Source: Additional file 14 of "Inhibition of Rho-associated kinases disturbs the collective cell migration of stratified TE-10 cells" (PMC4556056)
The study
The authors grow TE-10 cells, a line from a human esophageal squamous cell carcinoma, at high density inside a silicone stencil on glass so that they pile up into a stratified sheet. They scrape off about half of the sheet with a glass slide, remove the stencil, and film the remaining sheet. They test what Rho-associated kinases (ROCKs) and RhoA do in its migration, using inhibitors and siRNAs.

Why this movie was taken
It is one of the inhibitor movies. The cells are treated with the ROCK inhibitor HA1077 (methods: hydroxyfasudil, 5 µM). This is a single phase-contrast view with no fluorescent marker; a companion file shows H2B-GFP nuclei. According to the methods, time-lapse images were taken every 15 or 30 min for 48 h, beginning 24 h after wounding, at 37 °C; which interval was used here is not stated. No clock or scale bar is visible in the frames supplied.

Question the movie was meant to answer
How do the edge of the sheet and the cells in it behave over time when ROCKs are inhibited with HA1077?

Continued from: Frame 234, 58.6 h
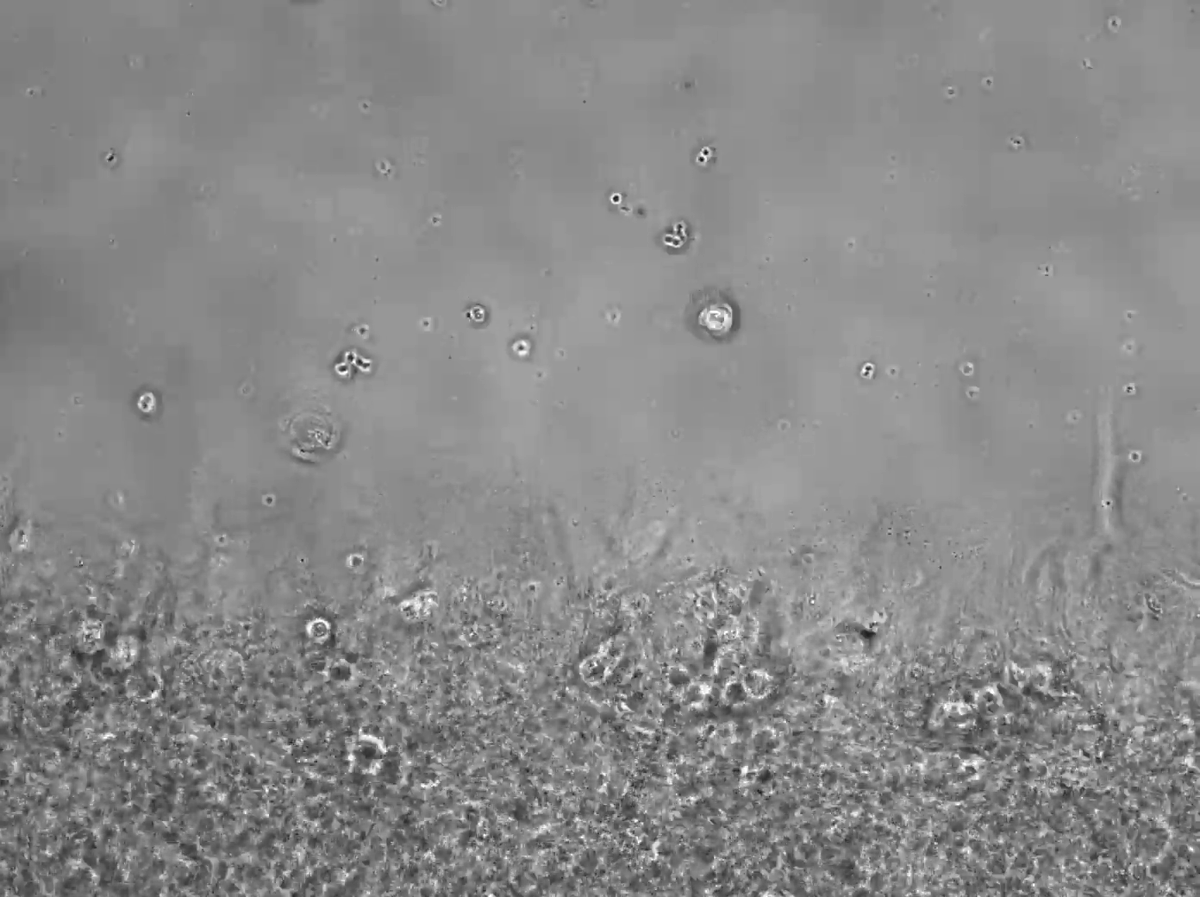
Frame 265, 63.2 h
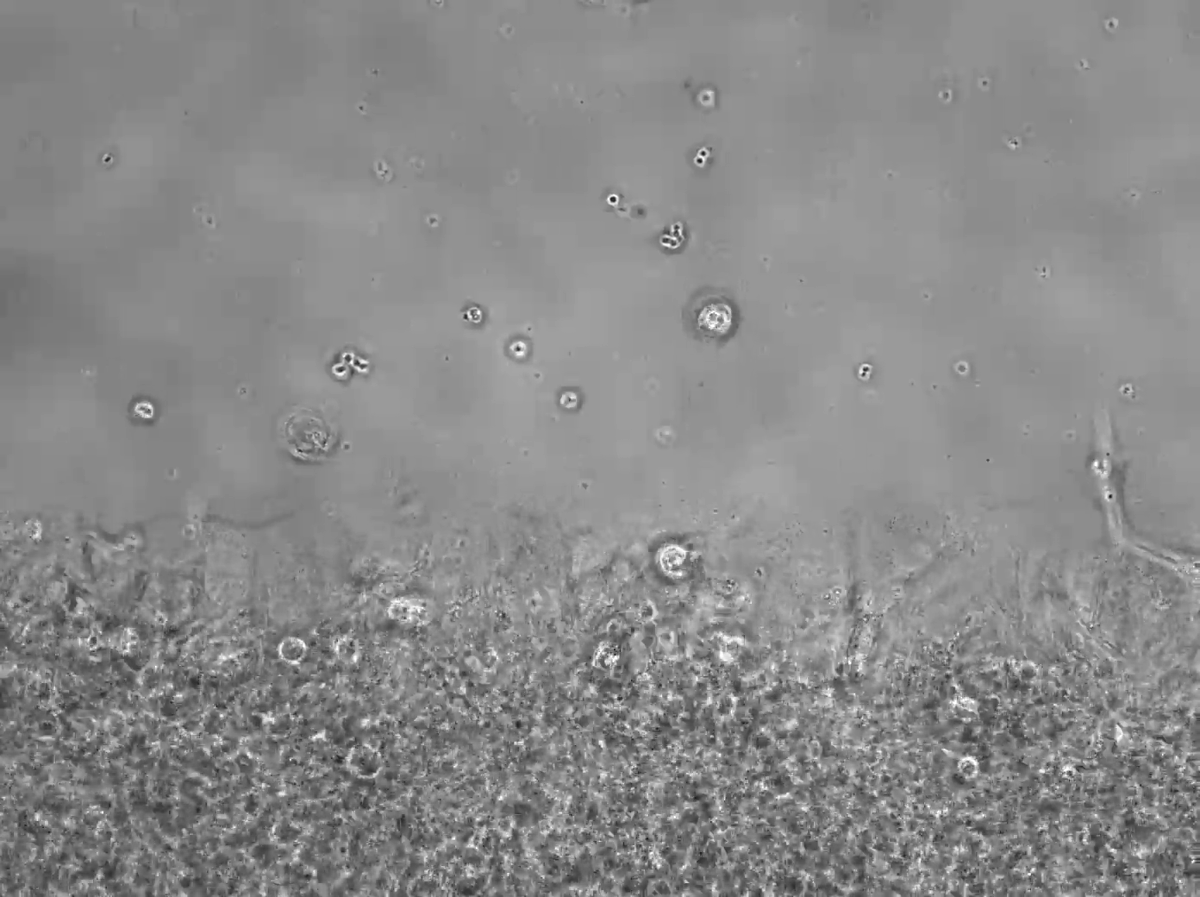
Front cells are now dividing under HA1077. Near mid-margin a smooth rounded body stands out at 61.7 h. The companion H2B-GFP film shows its chromosomes lined up as a plate at 61.7 and 62.2 h and split into two groups by 62.8 h, after which it flattens from view. Another plate beside it has separated by 63.2 h, and more appear toward the end opposite the bay. Mitotic rounding, division and respreading are thus all possible at this dose.

The thin zone also widens. Front nuclei edge outward by about a fifth of a nuclear length while those deep in the sheet nearly stop, and coarse piled tissue near mid-margin gives way to smoother, spread cells. Upper cells are probably joining the spreading layer or being lost.

The mid-margin cluster largely comes apart. A granular group appears over the fringe by 60.1 h and compacts into a bright rounded body, which persists to 63.2 h without a chromosome plate and is probably a rounded or dying cell.

At the far end, the upright process becomes bent as a thick sideways arm sharpens from 60.1 h, and its tip ends slightly nearer the sheet. The slanting stem I described as fading was therefore probably hidden, not lost. The sharp bend suggests a strand held taut between adhesions, implying residual tension.

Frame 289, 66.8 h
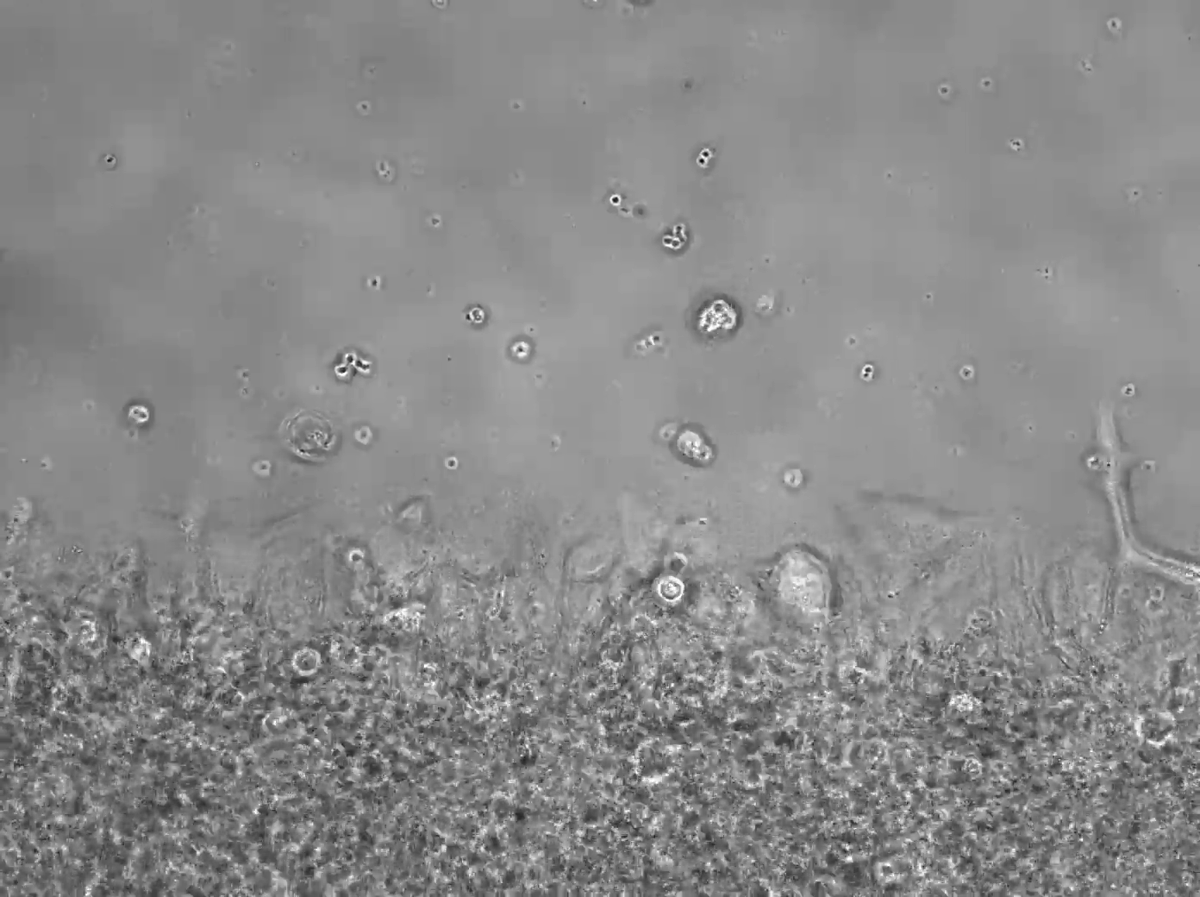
Cell division dominates the front while the sheet makes no collective advance. At 65.3 h a spread front cell at mid-margin pulls up into a large, thin-rimmed translucent body, and the companion H2B-GFP film shows a chromosome plate across it at 65.3 and 65.8 h. By 66.4 h two bodies replace it, each with its own compact chromatin, and by 66.8 h they have flattened back into the layer. A second translucent body rounds up farther along the margin and carries a plate at 66.4 and 66.8 h, so it has not yet divided. Nuclei at all depths hold position against the glass, so dividing and respreading in place adds cells without moving the edge.

A smaller oval that appears beside the first dividing cell shows no chromatin plate and moves outward by 66.2 h, probably a shed cell or fragment. Bright rounded cells just behind the fringe fade from 65.0 h, and the bright rounded body slips back toward the sheet without dividing. Probably the same large shed cell becomes lobed as its chromatin separates into two small, bright clumps, fitting death. The stranded head left by the broken tether stays unchanged.

Thin lobes with sharper borders persist beside the rounded body from 64.4 h. The bent process holds position, and a faint strand now runs from its bend to the sheet, a probable third anchor.

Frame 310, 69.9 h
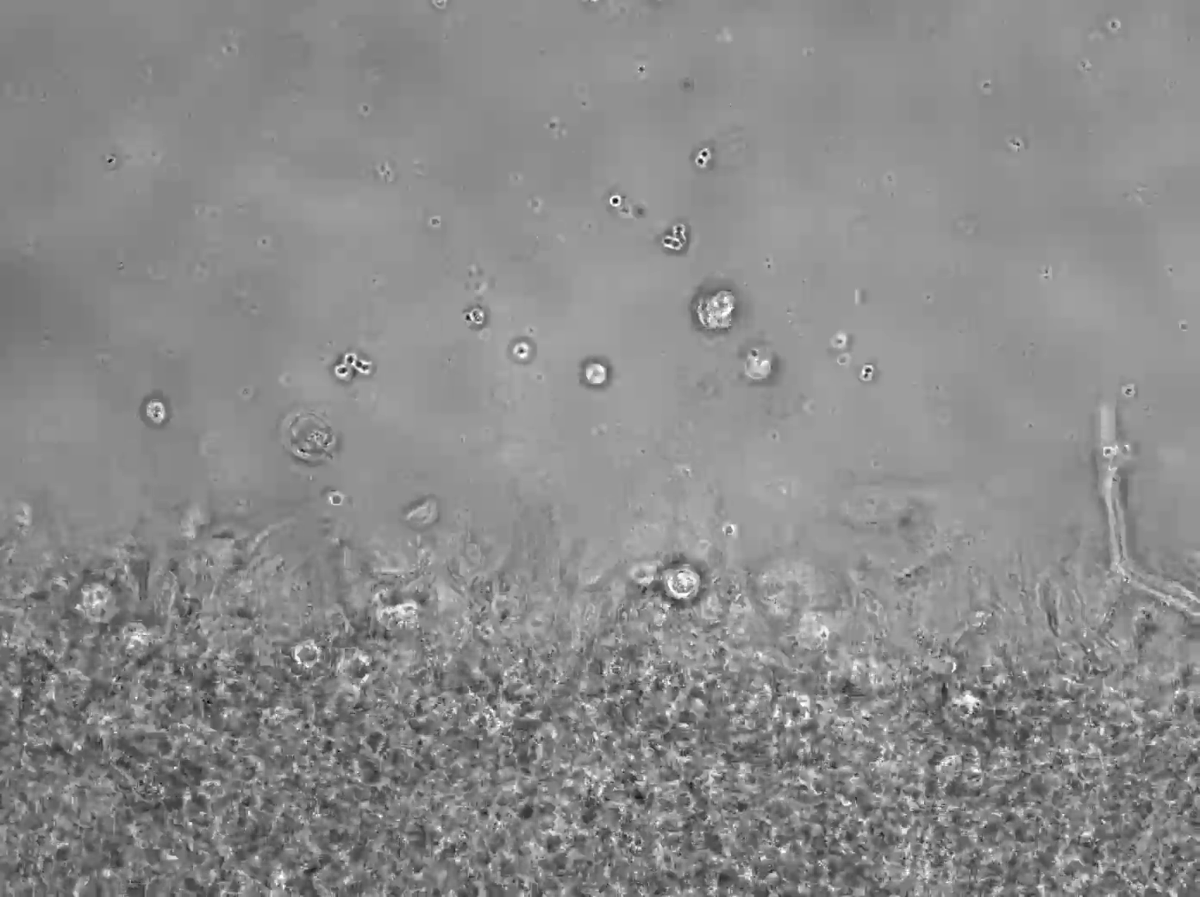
Cells in the thin front keep dividing under HA1077. The broad, spread cell by the bay pulls in its lamella and rounds up by 67.4 h, leaving an outward process attached, with its chromosomes in a plate in the companion H2B-GFP film. By 67.8 h two touching bodies replace it, each holding separated chromatin, and they flatten back into the layer by 68.9 h. The neighbouring translucent body, already carrying a plate, splits at the same step into two chromatin-bearing bodies with a smaller piece between, then also respreads. Toward the margin's other end a third plate separates by about 69.3 h. Mitotic rounding, cytokinesis and re-adhesion therefore all proceed.

RhoA drives cleavage in other cells, partly through ROCK, so inhibition may be partial or other effectors may suffice. The daughters respread almost in place, adding cells without clear advance of the front. The bright rounded body stays round and undivided, so it is probably not mitotic.

The bent process keeps its tip while its bend shifts toward the sheet and the upright part straightens, suggesting sustained tension.

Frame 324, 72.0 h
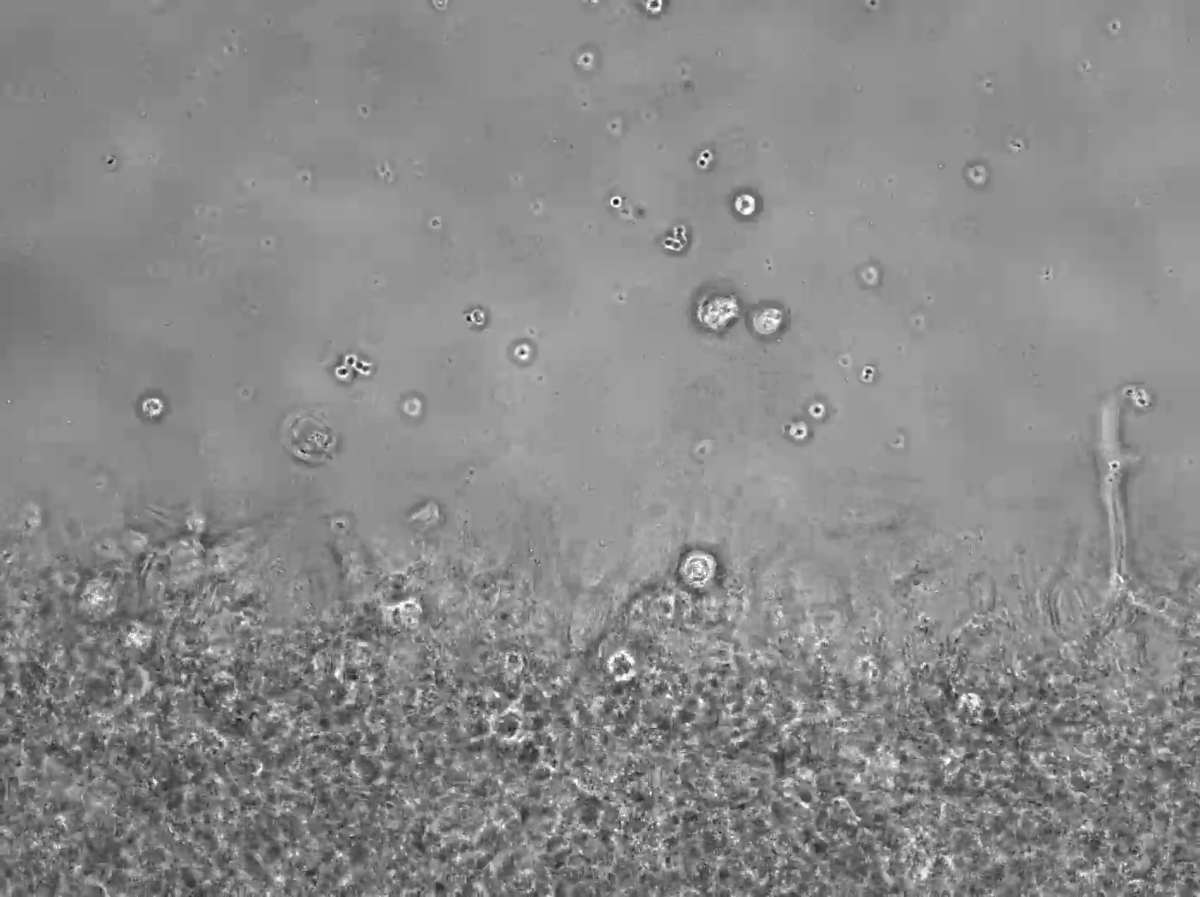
By the end of the 48 h, the sheet is creeping forward slowly again. Nuclei in the companion H2B-GFP film edge outward by less than a tenth of a nuclear length, with the coarse tissue following, while the thin front's outline gains no clear ground. At mid-margin, coarse tissue with small rounded cells becomes distinct up to the bright rounded body by 71.0 h, so cells may be repacking there, though a focus change could contribute. The bright body itself creeps outward by about half its diameter without dividing.

Deeper in, another cell probably rounds up: a faint ring at 70.7 h becomes bright by 71.0 h and persists to 72.0 h. No chromosome plate is visible there in the companion film, so loosening or death is likelier than mitosis. A plate does appear in the front toward the end opposite the bent process from about 71.4 h, so divisions continue.

The bent process remodels most. Its junction moves toward the sheet while its tip edges outward, and by 72.0 h the side arm dims as the strand to the sheet strengthens. Load has probably shifted between anchors, suggesting that tension persists under HA1077.

A shed cell drifts many diameters outward, too far for the slowly spreading cells here.

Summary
TE-10 cells form a piled sheet whose basal cells grip the glass while junctions bind it together. Under HA1077 the sheet stays coherent and no cells scatter. The field drifts toward the sheet and jumps once, at 58.3-58.6 h, hiding much of the movement. Measured against glass specks, the outermost nuclei in the companion H2B-GFP film of this field advance by two to three nuclear lengths in 48 h and deeper nuclei by just over one. The coarse upper texture moves about half as far as the deeper nuclei, so basal cells probably slide beneath loosely coupled upper cells.

Advance starts near 27 h, continues to about 58 h, nearly stops at 63-67 h and resumes weakly. Thin lobes spread from about 38 h and the bay fills by 58 h. A fan-tipped cell holds its nucleus in the compact base and loses its stem between 53.6 and 54.0 h; the body respreads at the edge and the head is stranded. A second tether rearranges its anchors up to 72.0 h. Front cells divide repeatedly from about 61 h. Some rounded cells are shed, one with clumped chromatin. The dense fragment that floats off by 32.6 h is probably passive.

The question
With HA1077 the edge advances as a connected sheet, slowly and unevenly. Edge cells form thin lobes and long, persistent tethers, and nuclei drift partly along the margin. In one vehicle-only film analysed in the same way, the nuclear front advanced roughly twice as far in the same number of images, by three to seven nuclear lengths along its length. That fits slower advance under HA1077, and in other keratinocyte-type cells ROCK inhibition reduces migration and retraction and makes cells larger and more spread (PMC6934852). One field per condition, with different edge shapes and no measure of ROCK activity, cannot establish the effect. The frames at 28.6, 53.6, 54.0 and 72.0 h show the behaviour best.

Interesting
1. One cell leaves its front behind: the nucleus stays in the base while the nucleus-free head keeps its place to 72.0 h. Retraction by breakage would follow if weak contraction cannot peel adhesions off the glass, but residual tension or simple thinning could also break the stem. Confidence is high for the location of the nucleus and low for the cause. Film membrane and paxillin labels with and without inhibitor, and cut stems with a laser, with and without blebbistatin.

2. At least eight front cells show chromosome plates followed by separation between about 61 and 70 h, while hourly sampling found none in the thin front earlier, and the advance stalls during part of this burst. Division therefore tolerates this dose. In human keratinocytes another ROCK inhibitor, Y-27632, increased progression through S, G2 and M (PMC10508688), but release from crowding could also explain the timing. Confidence is high for division and low for the cause. Compare mitotic timing and failed divisions across doses and in vehicle.

3. The bent tether straightens and shifts anchors (58.6-72.0 h), so it seems to carry load despite HA1077. Residual myosin activity or passive elasticity could explain this. Confidence is moderate for tension and low for its source. Stain phospho-myosin and compare recoil after laser cutting.

